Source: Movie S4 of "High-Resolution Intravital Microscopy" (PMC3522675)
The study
The authors develop multi-beam striped-illumination two-photon laser-scanning microscopy, which modulates the excitation pattern during scanning, and compare it with standard two-photon set-ups in mouse tissue. They also use it to film germinal centers in the popliteal lymph node of live mice.

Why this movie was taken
It is part of the intravital time-lapse work on B cells and follicular dendritic cells (FDCs), 9 days after immunization with NP-CGG. It is a zoom-in, front view, of a larger 3D recording (Movie S3). Green: transferred antigen-specific B cells (B1-8+/+ Jκ−/− EGFP+/+) in a C57BL/6 mouse. Magenta/purple: FDCs stained in situ with an anti-CD21/CD35 Fab fragment coupled to ATTO590; it labels complement receptors known to bind immune complexes on the FDC surface. Excitation 860 nm. Single panel, one frame per 60 s, clock 0 to 19 min. Printed scale bar 10 µm; the caption gives a field of 38 × 38 × 12 µm, which does not match the bar, so absolute scale is uncertain.

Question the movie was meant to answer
How do the B cells and the CD21/CD35-labelled signal on FDCs behave over time, and how are they positioned relative to each other?

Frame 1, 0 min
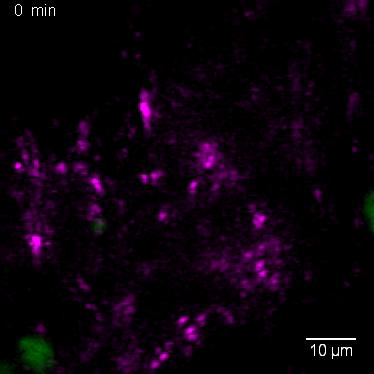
The light zone of a germinal center is built on follicular dendritic cells (FDCs), stationary stromal cells whose fine processes form a mesh among densely packed B cells. Other work shows that FDCs use the complement receptors CD21 and CD35 to hold immune complexes on their surface for days to weeks. B cells crawl through the mesh, test their receptors on that antigen, take some of it up and present it to T helper cells, so survival favours better binders. Nine days after NP-CGG, this reaction should be well under way. The movie asks whether the FDC receptor sites stay put while NP-specific B cells move, and where the two meet.

At the start, the anti-CD21/CD35 Fab marks bright puncta and short streaks within fainter patches. This suggests receptor concentrated on parts of the FDC processes, although thin processes cut by a shallow volume would also look broken up. The dark spaces are probably filled with unlabelled host lymphocytes, since only transferred cells carry EGFP. Those EGFP+ B cells are few and lie mostly at the margins of the labelled network. One small, faint EGFP profile sits directly beside a CD21/CD35 cluster, perhaps the tip of a cell mostly outside the volume; proximity alone does not show antigen contact.

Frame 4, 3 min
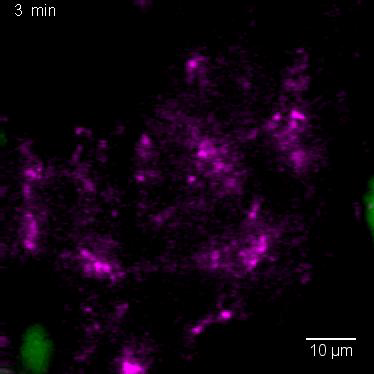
The FDC network keeps its overall layout for these 3 minutes while its CD21/CD35-rich spots change from minute to minute. The central cluster and the one below it persist, as expected of an anchored stromal cell, but their puncta regroup. A bright streak at the network's upper edge is lost within the first minute, and another cluster brightens from the second minute on. Unlabelled lymphocytes crawling past might bend the thin processes, and receptor complexes might shift along the membrane. Slight tissue movement in depth through this shallow volume could also make whole clusters appear or fade, so new receptor delivery cannot be inferred.

The EGFP+ B cell below the network stays within about 1 µm of its starting place from 0 to 3 min but goes from rounded to elongated, consistent with amoeboid probing without net migration. The faint EGFP profile beside the CD21/CD35 cluster is seen at 0 and, more weakly, at 2 min and is absent now. The wider recording this view was cut from (Movie S3) shows it fading in place, so it is probably a cell slipping out of depth rather than one making and breaking contact.

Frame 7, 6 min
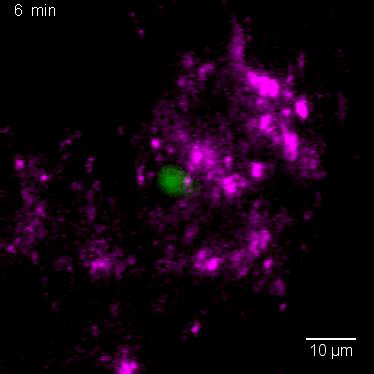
An NP-specific B cell comes into view at a receptor-rich FDC site, the first sustained apposition here. It is absent at 3 min, appears below the central cluster at 4 min and remains through 6 min. It probably did not crawl in: the wider recording (Movie S3) already holds a faint EGFP profile at about this place from 0 to 3 min, so the cell is more likely rising into the sampled depth. One CD21/CD35 punctum lies on its flank from 4 to 6 min. A punctum already sat there at 3 min, so the label probably belongs to the FDC, although the cell may also have been there, out of depth. B cells can carry CD21 and CD35 too (PMC8072117). The cell body and a fainter extension past the punctum vary in outline while the cell is only partly sampled. Antigen contact or uptake is possible, but overlap through the depth of the volume cannot prove either.

The two EGFP+ cells at the margins are gone from this view by 6 min. In the wider recording one of them keeps its place and merely dims, again as expected of movement in depth. The upper FDC region brightens sharply in the last minute, too fast for new receptor synthesis; processes bending or tissue shifting into the volume are likelier.

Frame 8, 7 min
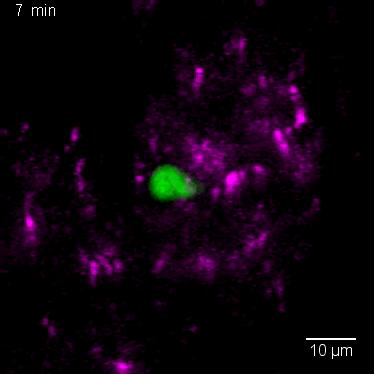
The NP-specific B cell keeps its place at the FDC site for a third minute, and more of it comes into view. It now looks pear-shaped: the broad end faces away from the central cluster, while the narrow end stays over the CD21/CD35 spot, now a fainter, smeared overlap. The narrow end could be a trailing uropod held at an adhesive contact or a protrusion probing the FDC; one minute cannot separate them, nor show antigen transfer.

The profile has nearly doubled in area since 6 min and its total EGFP signal has more than doubled. EGFP cannot accumulate this fast, so more of the cell probably lies within the volume, and its new outline need not mean that the cell changed shape. The wider recording (Movie S3) shows the same cell growing smoothly from 4 to 7 min.

The upper FDC region loses most of its sudden brightness, while the central cluster and the spots beside it persist in altered form. This quick reversal favours bending processes or depth shift over receptor turnover.

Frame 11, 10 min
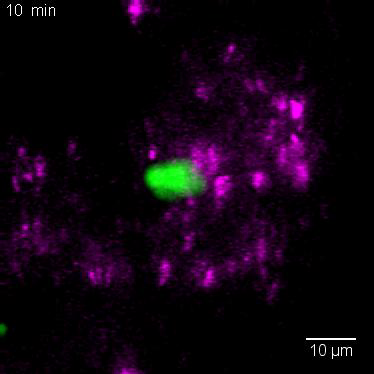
The NP-specific B cell stays beside the same FDC cluster, now for at least six minutes since 4 min, while still more of it comes into view. Its narrow end fills out at 8 min, and the cell then becomes an oval whose blunt end faces the central CD21/CD35 cluster. The body shifts by only about 1 µm in three minutes, whereas a model built on germinal center imaging uses a mean B cell speed of 7.5 µm/min (PMC5165234). Adhesion or antigen binding could hold it, but the wider recording (Movie S3) argues for caution: other EGFP+ cells, including some far from FDC label, are just as stationary, so crowding or low motility across the tissue would also fit. Because the cell did not pull away, a uropod of a departing cell is now less likely at 7 min.

Receptor overlap persists on the FDC-facing side. It looks wider at 10 min, but label looks stronger across much of this view at that minute and not in the wider recording, so broader contact cannot be inferred. The adjoining cluster brightens at 8–9 min and divides into lobes by 10 min. A new labelled cluster appears beyond the network's upper border at 10 min, and another EGFP+ cell begins to show at the far margin, away from this site.

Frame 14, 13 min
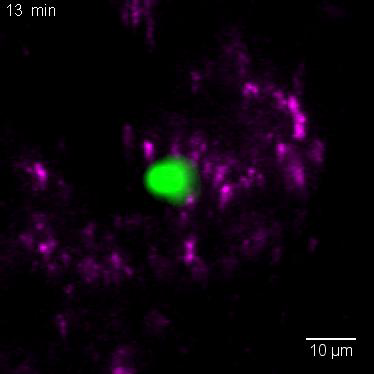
The NP-specific B cell remains at the same FDC site, now for at least nine minutes since 4 min. It looks angular, with a corner toward the FDC cluster, at 11 min, broad and rounded with a dimmer lower lobe at 12 min, and more compact by 13 min. The compaction is probably not a contraction: the wider recording (Movie S3) shows the same cell at 13 min as large as or larger than at 12 min, so how the cell is rendered or sampled here likely sets part of the outline. The outer edge hardly moves from 11 to 13 min, which shows a cell that keeps its place, whether tethered or confined by neighbours.

One CD21/CD35 punctum stays at the cell's lower FDC-facing flank from 11 to 13 min. A small persistent adhesion or antigen-bearing site would fit, as would a process lying above or below the cell.

The FDC network changes more widely. The central cluster dims and fragments, the part of the network below the B cell fades, and the far FDC edge resolves into a curved string of spots, probably a process bending or shifting in depth. Because label is lost away from the cell as well as next to it, receptor removal by the B cell cannot be inferred. The marginal EGFP+ cell is gone by 11 min.

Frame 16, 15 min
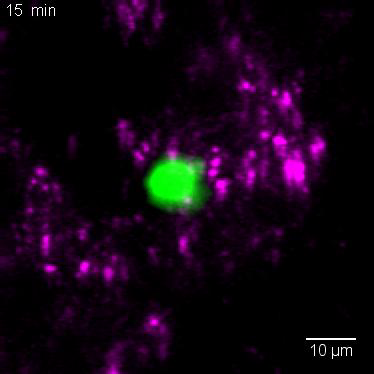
The NP-specific B cell stays at its FDC site, now for at least eleven minutes since 4 min, and shows its largest profile so far, about 10–12 µm across, the size of a large activated B cell. It looks fuller at 14 min, but the wider recording (Movie S3) shows no matching jump in size, so this need not be spreading. At 15 min a small, dim lobe points from its upper FDC-facing side toward the central cluster, possibly an actin-driven protrusion probing nearby processes.

The CD21/CD35 punctum at the lower flank stays within about 1 µm of its 13 min place and lies inside the cell's outline at 14 and 15 min. An FDC site that the cell covers or wraps would fit, as would label taken into or carried on the cell, or a process at another depth. Further overlap appears at the cell's top from 14 min and at the new lobe at 15 min, suggesting several places where cell and label lie close.

The central cluster shows a row of bright puncta at 15 min, which weakens receptor removal as the cause of its earlier dimming. Clusters far from the B cell also sharpen or brighten while the far string breaks up, and the lower network stays faint. These unlike changes across the field favour tissue or process movement in depth over a local response.

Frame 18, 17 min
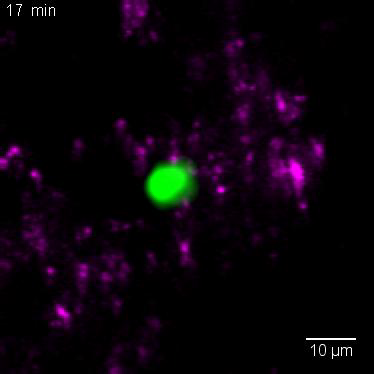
The NP-specific B cell stays at its site, now for at least thirteen minutes since 4 min, and its apparent retreat from the mesh is doubtful. In this view a broad shoulder toward the mesh at 16 min thins to a faint fringe by 17 min as the body becomes smaller and oval. The wider recording (Movie S3) shows the same cell with an almost constant size from 15 to 17 min, so a protrusion being drawn in by contraction cannot be inferred. What holds in both views is a large cell that keeps its place: here its outer edge hardly moves.

The lower CD21/CD35 punctum ends at the cell's dim border, having moved less than 1 µm since 15 min. Because the change in the cell's outline is uncertain, this does not separate label anchored on an FDC process from label carried by the cell. The top punctum also stays near its place.

Much of the network looks dimmer at 16 min, and some spots return by 17 min, but the wider recording shows little overall change, so this general dip is not receptor loss. The central cluster is weaker than at 15 min apart from one persistent punctum, and the lower network is nearly gone while the far upper edge stays labelled. That pattern is likelier to be movement in depth than removal by the B cell.

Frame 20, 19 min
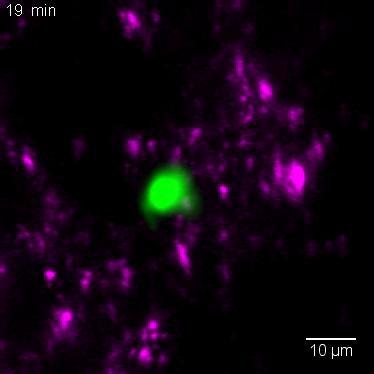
The NP-specific B cell remains beside its FDC site, where it has now been seen for at least fifteen minutes since 4 min, but its body drifts slightly. It looks angular at 18 min. By 19 min it has a compact bright body with dimmer lobes on its lower FDC-facing side and its lower outer side. These could be thin actin-driven protrusions, though partial sampling in depth could also dim them. The body moves nearly 2 µm away from the top punctum between 17 and 19 min, its largest shift since 15 min, and part of this may be tissue movement.

The lower CD21/CD35 punctum stays within about 1 µm and lies inside the cell's dim margin again at 19 min. It moves less than the cell body does, which mildly favours label on an FDC process over label carried by the cell, but two minutes and a shallow volume cannot settle it.

FDC clusters brighten near and far from the cell, again favouring movement in depth over a local response. Over the whole record the FDC pattern has changed gradually: label has strengthened on the upper side and faded at the centre and below, so the final layout no longer matches the first. One B cell remains in view beside the mesh. Adhesion or antigen engagement is plausible, but antigen transfer is not shown.

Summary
Follicular dendritic cells (FDCs) form a fixed mesh in the germinal center. Other work shows that they hold immune complexes through CD21/CD35 for B cells to test (PMC3448061). Here the CD21/CD35 pattern stayed recognizable from minute to minute but changed steadily: label strengthened on the upper side, faded at the centre and below, and by 19 min no longer matched the first pattern. The upper region also brightened sharply at 6 min and dimmed by 7 min, too fast for receptor synthesis. Tissue movement in depth through a thin volume is the likeliest main cause; an anchored FDC mesh could still lie beneath it.

Transferred B cells were few. Two at the margins were gone by 6 min, and another appeared briefly around 10 min. One B cell came into view beside the central cluster at 4 min, grew to a profile about 10–12 µm across, and was still there at 19 min, about 3 µm from where it was first seen. The wider recording (Movie S3) already holds a faint profile at its site from 0 min, so it probably rose into the sampled depth rather than crawling in. That recording shows the cell growing smoothly to a steady size by about 13 min, without the shrinkage seen here at 13 and 17 min, so many of the shape changes in this view are uncertain.

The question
The movie answers the question partly. It clearly shows one B cell staying next to CD21/CD35-labelled FDC sites for at least 15 min (4–19 min). Puncta lie over its margin at many times, and one stays within about 2 µm at its lower flank from 11 to 19 min. Membrane contact, receptor engagement and antigen transfer are not shown, because overlap through the depth of the volume can mimic them, and B cells can carry these receptors too (PMC8072117). The movie does not show that the FDC pattern is stable, nor that the FDC is what holds the B cell, since cells far from label are equally still. One cell cannot represent the population.

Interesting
1. The B cell hardly migrates, yet neither do most EGFP+ cells in the wider recording, including those far from FDC label: they shift roughly 0.3–1 µm/min sideways, against 7.5 µm/min in a model built on germinal center imaging (PMC5165234). Crowding or low motility across the tissue explains this as well as FDC adhesion does. I am confident of the stillness, unsure of the cause. Other NP-specific B cells have been seen in both brief and lasting FDC contact (PMC8060033). A motile T cell population as a control, blocking LFA-1 and VLA-4, and B cells that do not bind NP would help separate these.

2. A CD21/CD35 punctum stays at the cell's lower flank from 11 to 19 min, sometimes within its outline and sometimes at its border. It could be a stable antigen-bearing FDC site; confidence is low to moderate that it is anchored on the FDC, low that it holds antigen. Labelled NP immune complexes, an FDC membrane reporter and finer depth sampling could test this.

3. Over the same minutes the focal B cell brightens, other EGFP+ cells in the wider recording fade in place while another brightens, and FDC label moves from one side of the field to the other. Photobleaching alone cannot brighten a cell, so slow movement in depth is the likeliest cause; confidence is moderate to high. A static stromal or collagen reference with drift-corrected, deeper stacks would test this, and photobleaching recovery would test receptor mobility.

